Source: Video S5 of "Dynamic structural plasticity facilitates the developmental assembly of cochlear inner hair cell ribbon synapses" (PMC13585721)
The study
The authors film cochlear inner hair cells in short-term organotypic cultures of the neonatal mouse organ of Corti, and track ribbon precursors (the small bodies from which presynaptic ribbons are built) in relation to the postsynaptic contacts of afferent neurons.

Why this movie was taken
It is a close-up example of precursors near one synaptic contact, in untreated tissue, shown without the software-rendered surfaces. Magenta is virally expressed fluorescent RIBEYE, marking ribbon precursors; cyan is PSD95-HaloTag with a fluorescent ligand, marking the postsynaptic density (PSD). White dots and lines appear to be the tracking software's particle positions and paths. The related figure gives culture age as P7 plus 1 day in vitro; the exact mouse line, RIBEYE tag and ligand are not stated for this movie. Single panel, from 3D spinning-disk imaging. The printed clock runs from about 17 min 26 s to 41 min 15 s; distinct images appear to be roughly 48 s apart. Scale bar 2 µm.

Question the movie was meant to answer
How do the ribbon precursors near this PSD behave over time, in position, number, size and shape?

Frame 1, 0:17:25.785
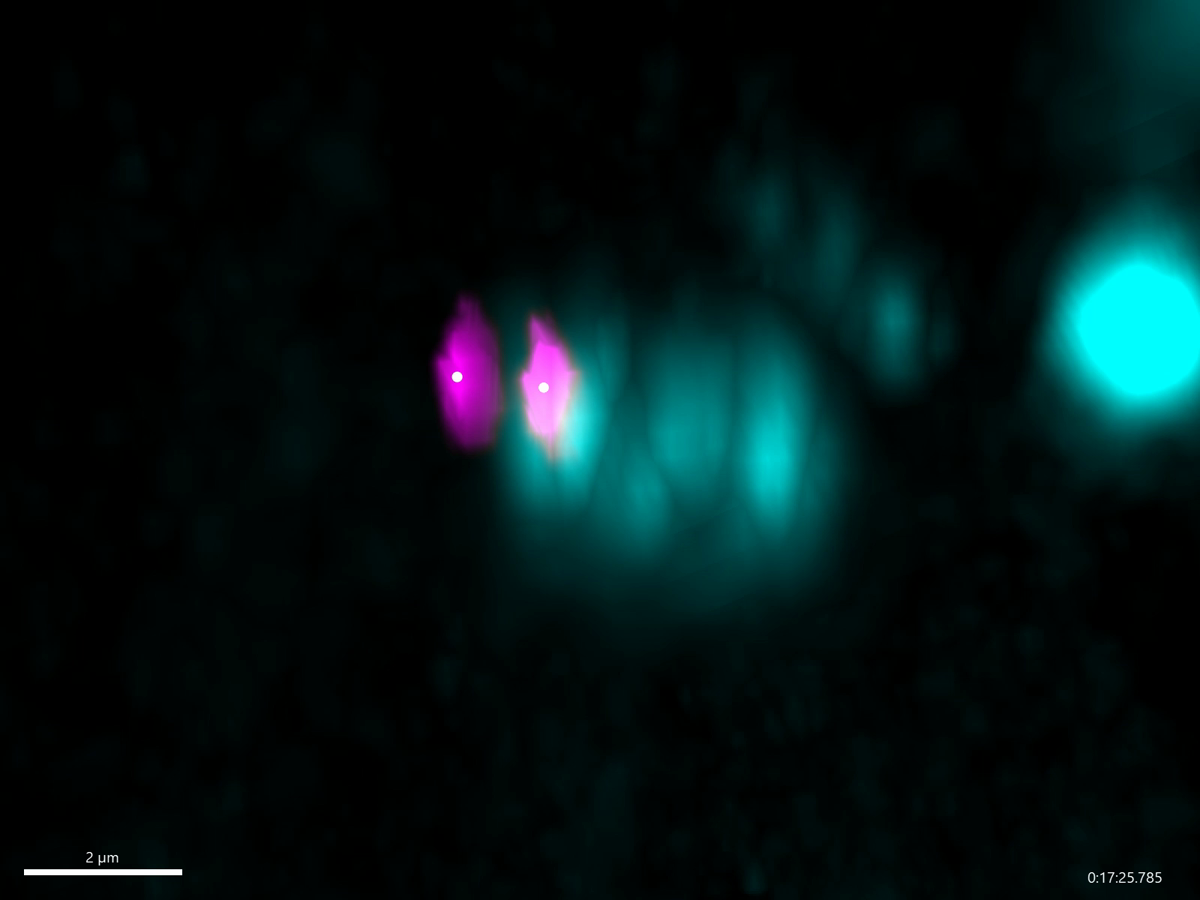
An inner hair cell in the neonatal cochlea is building its output synapses. Ribbons, scaffolds made mainly of RIBEYE, will tether vesicles opposite the glutamate receptors of each afferent neuron, whose postsynaptic density is organised by PSD95. Earlier work in mouse hair cells shows that small RIBEYE precursors form in the cytoplasm, move partly and slowly along microtubules, and both fuse and split on the way to the active zone (PMC11042220), where several small bodies eventually give way to one larger ribbon. The movie asks whether precursors beside one contact stay put, approach, merge or split.

At the start this contact has two separate precursors, with tracked centres about 1.1 µm apart. One overlaps the edge of the PSD95 signal and is probably docked or nearly docked at the presynaptic membrane; the other lies just beyond it, on the side away from the PSD, probably still in hair cell cytoplasm. Overlap in this view cannot prove attachment. Both look stretched along the same axis as the PSD95 patches, so blur along the optical axis probably contributes to their shape. PSD95 spreads across about 4 µm in several patches, broad for a single density; the surface-rendered version of this movie outlines only the patches next to the precursors, so the rest probably belongs to neighbouring densities or diffuse protein in afferent terminals. Two bodies at one contact fit an immature synapse, but whether they will join is still open.

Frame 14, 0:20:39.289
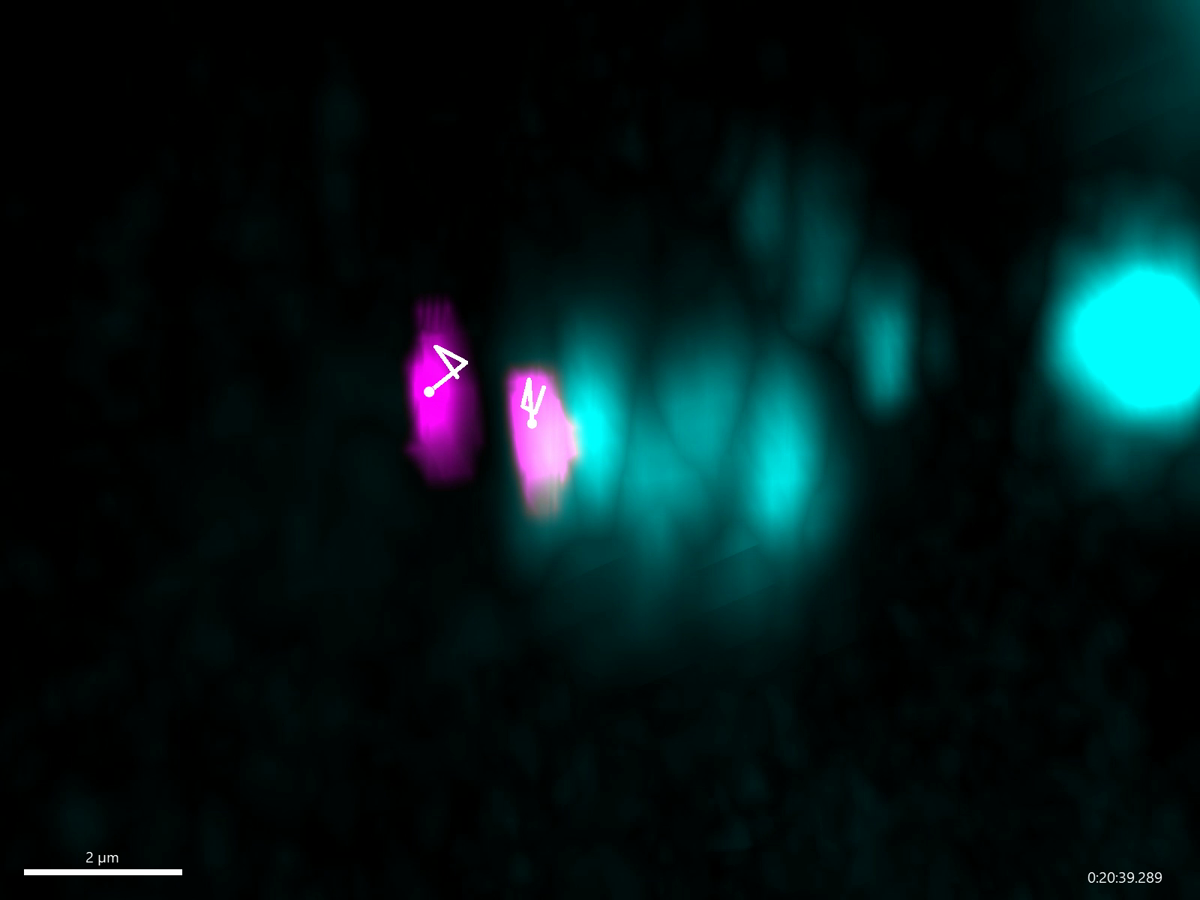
The two precursors come together and part again within about three minutes, so this encounter does not end in fusion. Their tracked centres first move apart to about 1.5 µm, then close to about 1.1 µm at 19:10, when the RIBEYE signals abut, and to about 0.8 µm by 19:55, when they run together into one continuous body. By the next image, about 45 seconds later, they are two bodies again, about 1.4 µm apart.

The signals may have joined through real contact, perhaps a brief bridge, or only through optical overlap; whether RIBEYE was exchanged cannot be read here. Both tracks turn back on themselves, with net shifts under 0.5 µm, some of it probably shared tissue drift. That suggests confined jostling more than sustained transport. The inner precursor stays against the edge of the PSD95 signal throughout, consistent with a loose anchor, while the outer one approaches and retreats, probably untethered or held by a cytoskeletal track that can pull it either way.

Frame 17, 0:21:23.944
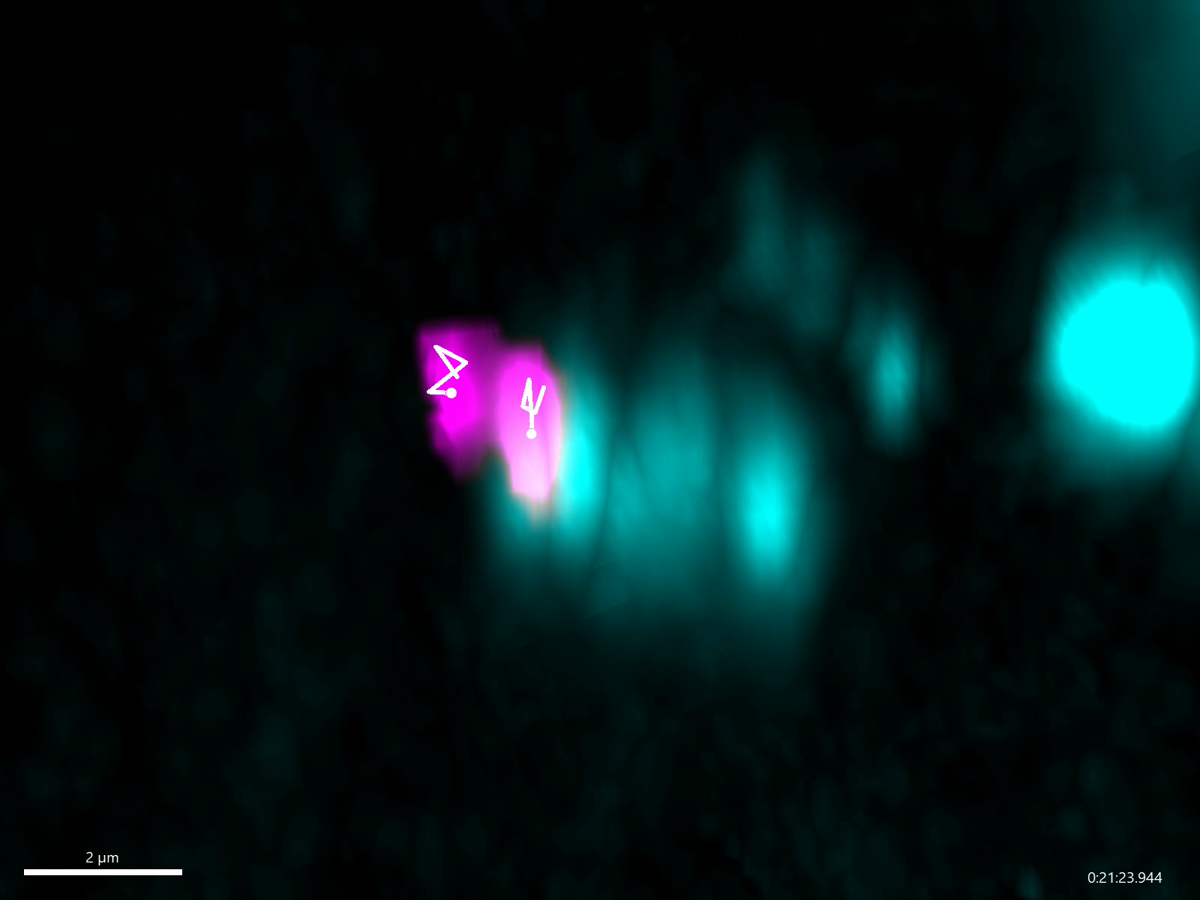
The outer precursor swings back toward its neighbour, and the two RIBEYE signals meet for a second time. Their tracked centres close from about 1.4 to 1.1 µm, mostly through a 0.3 µm move by the outer body. Weaker signal now bridges them on one side, but a notch and two distinct lobes remain, so they are touching or optically overlapping and have not visibly fused.

A repeated approach fits two bodies confined near the same active zone, where each encounter is another chance to merge. The net speed, about 0.4 µm per minute, is far below fast kinesin transport but close to the average of about 0.3 µm per minute reported for microtubule-associated precursors in mouse inner hair cells (PMC11042220). It therefore does not argue against slow, stop-and-go pulling along microtubules, although confined diffusion could give the same step and the sparse sampling could hide brief fast runs.

The inner precursor still overlaps the edge of the PSD95 signal. Several PSD95 patches shift about 0.4 µm along their long axis, more than its tracked centre does, so a rigid link to the PSD is not demonstrated; blur along that axis makes this a weak test.

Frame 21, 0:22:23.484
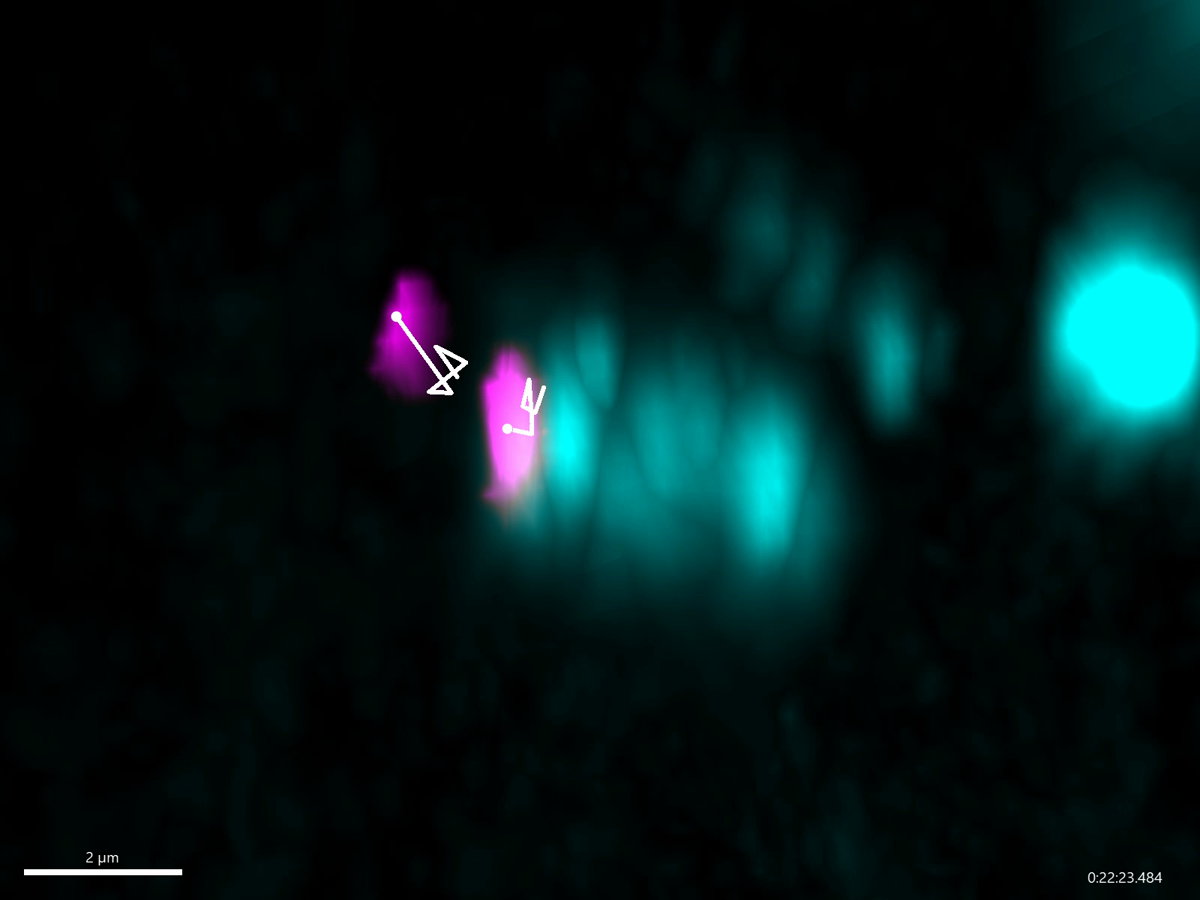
The second encounter also ends without lasting fusion: the outer precursor breaks away, leaving two RIBEYE bodies with a clear gap and no visible bridge. Within one sampling step its tracked centre moves about 1.2 µm, roughly 0.7 µm sideways away from the PSD and 1.0 µm along the blurred axis, where position is least certain, and the centre-to-centre distance grows from about 1.1 to 2.0 µm. The PSD95 patches shift only 0.2–0.4 µm, so drift cannot explain most of this.

Even the sideways part is longer than any step in the earlier jostling, so the outer precursor is less confined than I suggested. A pull along a microtubule, or diffusion after losing a weak attachment, could produce it; one step cannot separate them. The body also looks smaller and dimmer, which could reflect lost overlap with its neighbour, a focus change or RIBEYE left behind.

The inner precursor moves only about 0.3 µm, roughly alongside the nearest PSD95 patch, and still borders it. That favours a local anchor, although their overlap has narrowed.

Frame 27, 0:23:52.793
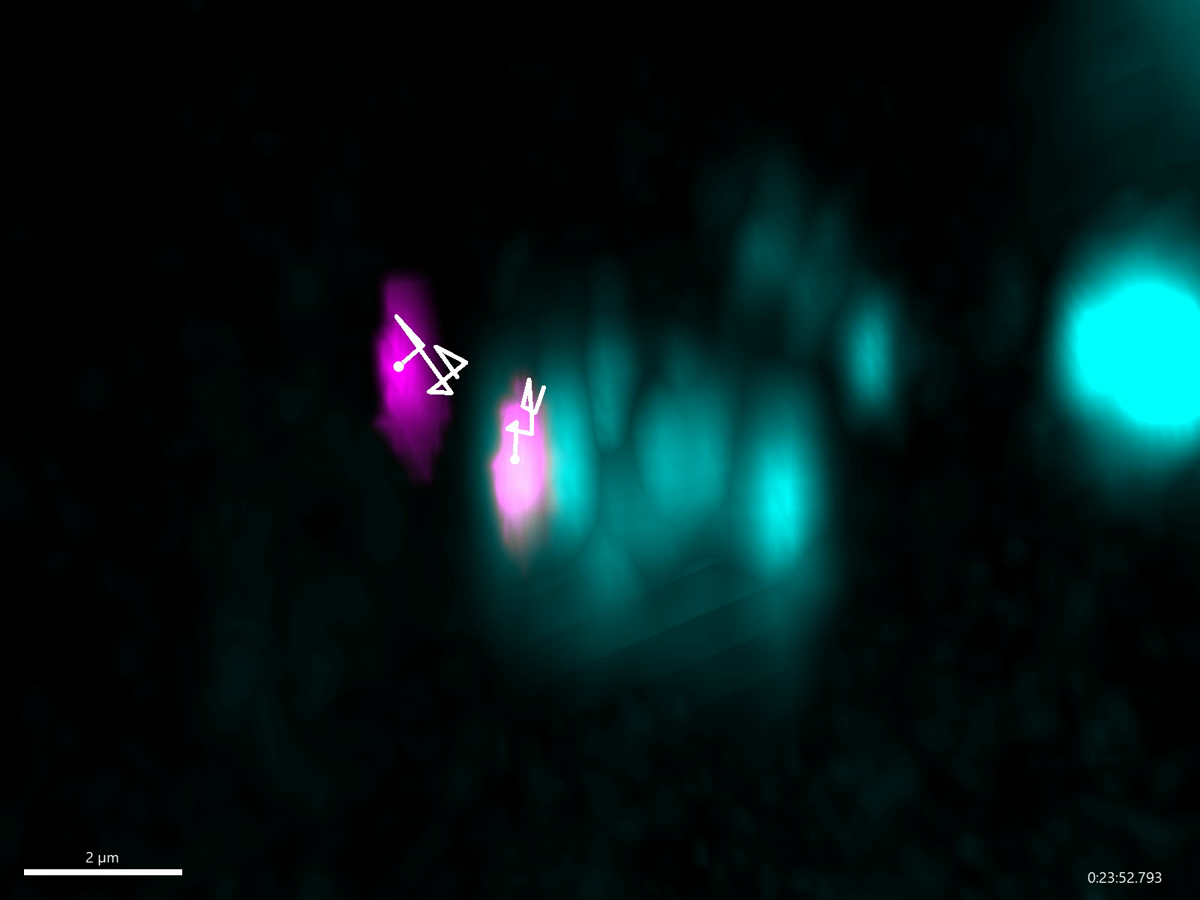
The outer precursor does not keep travelling away from the synapse: it turns back about 0.5 µm, narrowing the centre-to-centre distance from 2.0 to 1.5 µm by 23:08, then shifts again and leaves it near 1.9 µm. The bodies stay separate, with no third encounter. This reversal argues against steady outward transport along a microtubule and fits a weakly tethered or diffusing body, or one under alternating pulls. Part of the last step is shared, because the PSD95 patches and both precursors shift 0.25–0.45 µm the same way along their long axis.

The outer body is also larger and brighter again without having touched its neighbour. Its earlier dimming was therefore probably focus or orientation, not RIBEYE left behind.

The inner precursor moves with the neighbouring PSD95 patch in that last step, and their signals overlap more fully. The earlier narrowing was thus not the start of detachment, and a local anchor remains the better reading, though shared drift would look similar.

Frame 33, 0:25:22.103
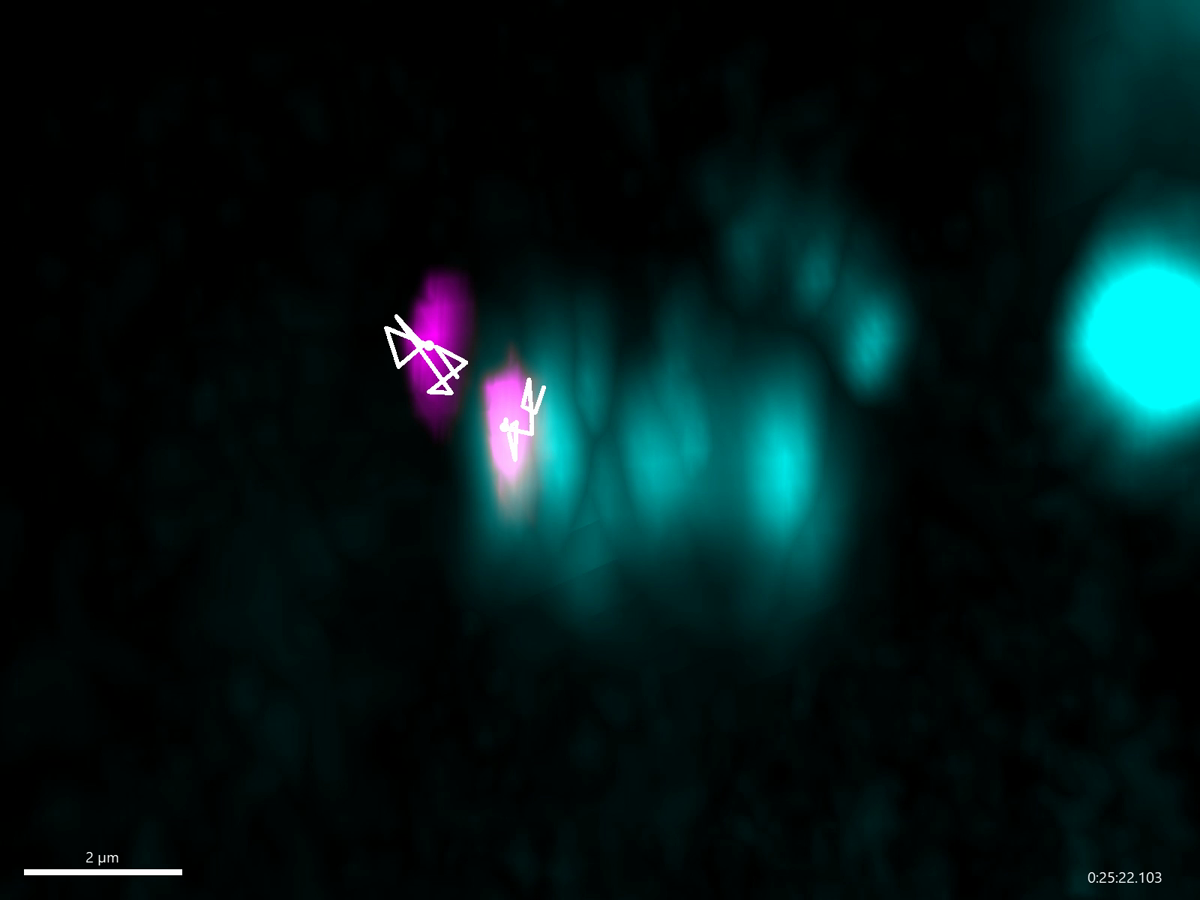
The outer precursor has turned back toward the synapse, but the two RIBEYE bodies have not met again. First both precursors shift together by about 0.5 µm, mainly along the blurred axis, and stay about 1.9 µm apart. The outer body alone then moves about 0.6 µm toward the PSD by 25:22, closing the distance to about 1.4 µm and leaving a narrow dark gap. Another reversal after the earlier escape suggests a body kept loosely near the active zone, perhaps by a flexible tether or by alternating motor pulls, although confined diffusion could do the same.

The inner precursor barely moves in the second step and still overlaps the edge of the PSD95 signal. In the first step, however, it shifted more than the neighbouring PSD95 patches, which moved only about 0.2 µm, so any anchor probably allows some play. Both RIBEYE bodies also become shorter in that step without touching; a shared change in focus is likelier than loss of ribbon material.

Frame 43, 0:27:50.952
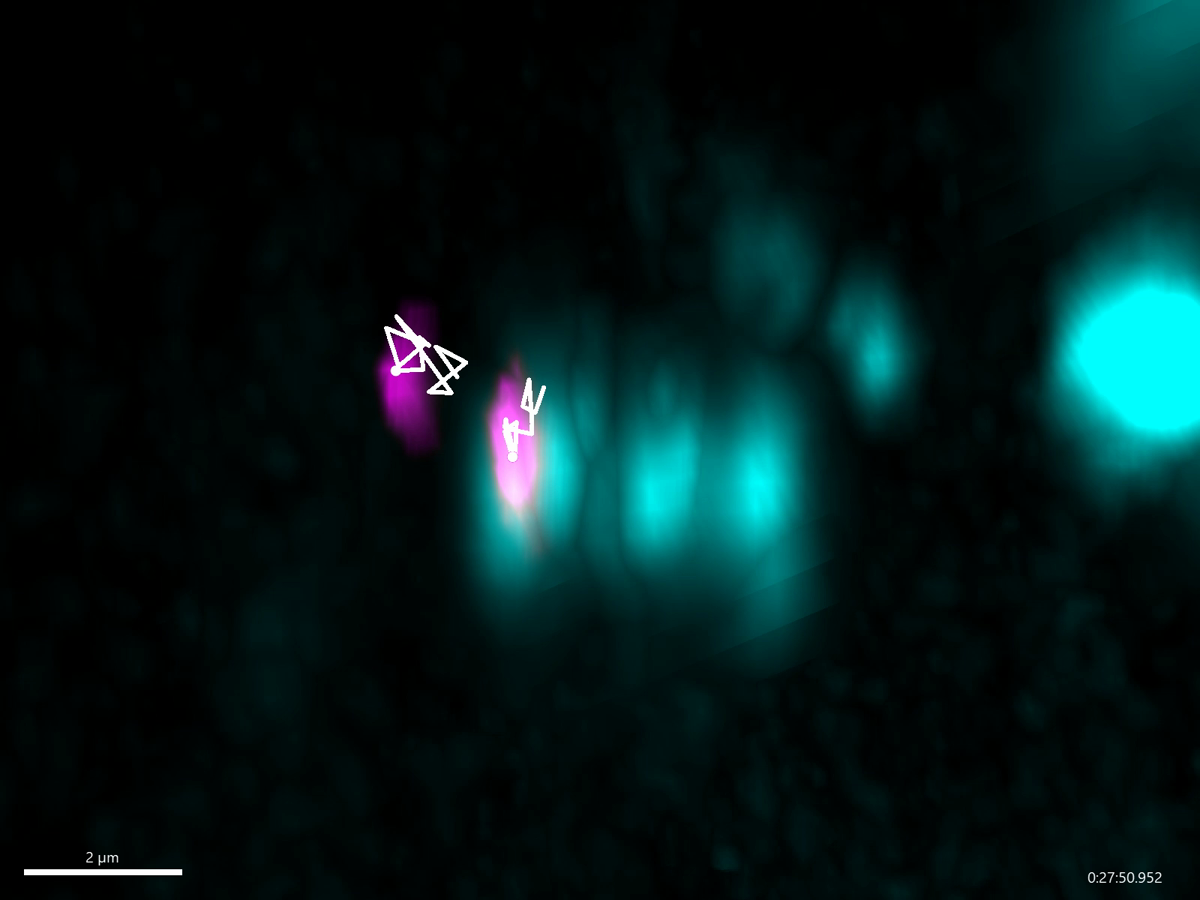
The outer precursor makes a third approach to its anchored-looking neighbour and parts again, so contact alone still does not commit these bodies to fusion. The centre-to-centre distance first rises slightly to about 1.6 µm, then falls to about 1.3 µm by 27:06, when a weak RIBEYE bridge joins two distinct lobes. By 27:51 the bridge is gone and the centres are about 1.8 µm apart. Both bodies had looked larger and brighter before meeting, so optical overlap may explain much of the bridge.

In the parting, the outer body shifts about 0.35 µm away from the PSD while the inner one moves about 0.3 µm along the blurred axis, still overlapping PSD95. Repeated return without escape favours confinement near the active zone, by a loose tether, alternating motor pulls or crowded cytoplasm.

The outer body ends dimmer and the inner one narrower. The outer body's earlier dimming reversed, so a focus change is likelier than RIBEYE loss or transfer.

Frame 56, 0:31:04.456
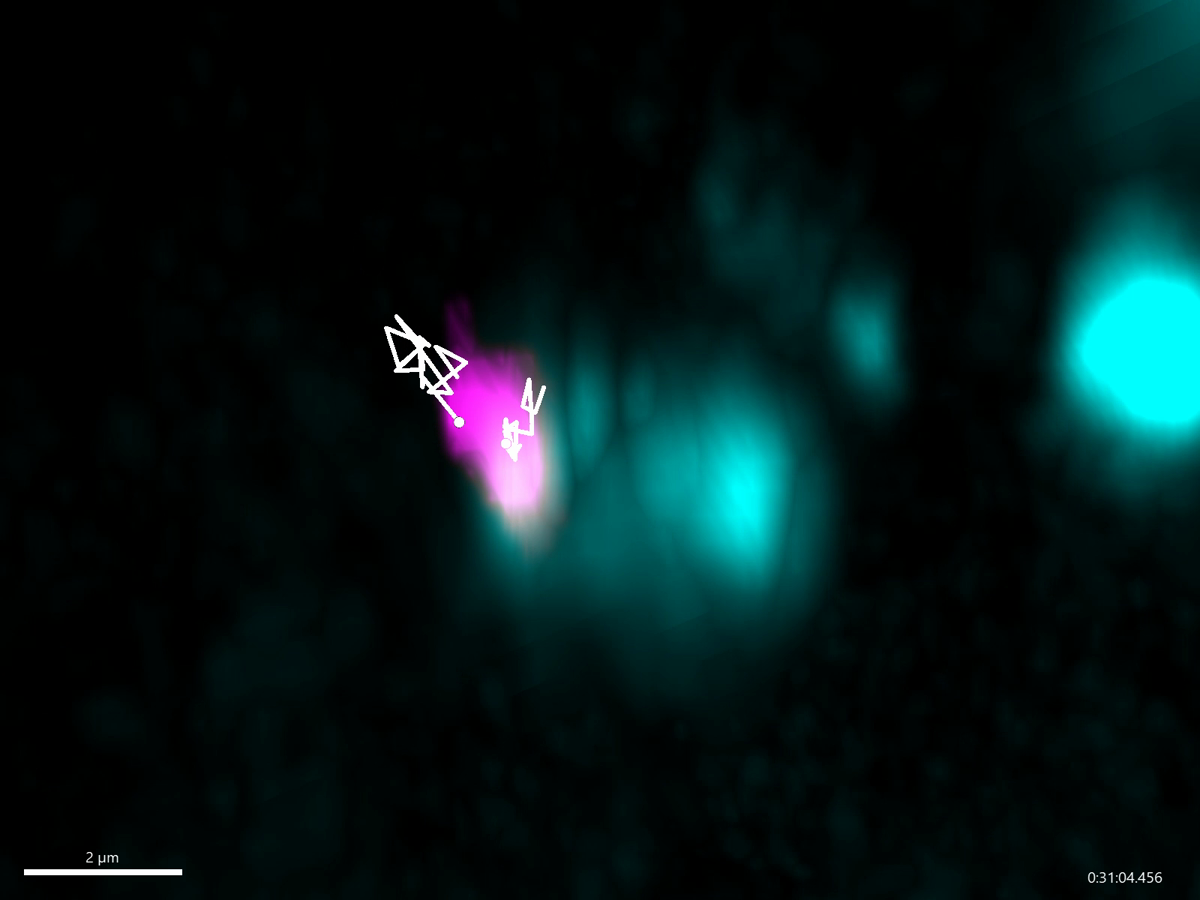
The outer precursor makes its fourth and closest approach, and the two RIBEYE bodies now look like one broad, continuous mass at the edge of the PSD95 signal. The approach comes in stages: the centre-to-centre distance falls from about 1.8 to 1.4 µm by 29:20, and a weak bridge appears by 30:20 with little further closing. By 31:04 the outer body has moved about 0.7 µm toward its neighbour, leaving the centres about 0.65 µm apart.

The inner precursor's tracked centre barely moves in that last step, so the mobile body came to the one that looks anchored. A microtubule-based pull, a shortening tether or diffusion into contact could all do this.

The junction is wider than in the two bridged encounters, which would fit the start of coalescence. The software still tracks two particles, however, and the first merged signal had come apart by the next image, so this is close apposition or early fusion, not proven fusion.

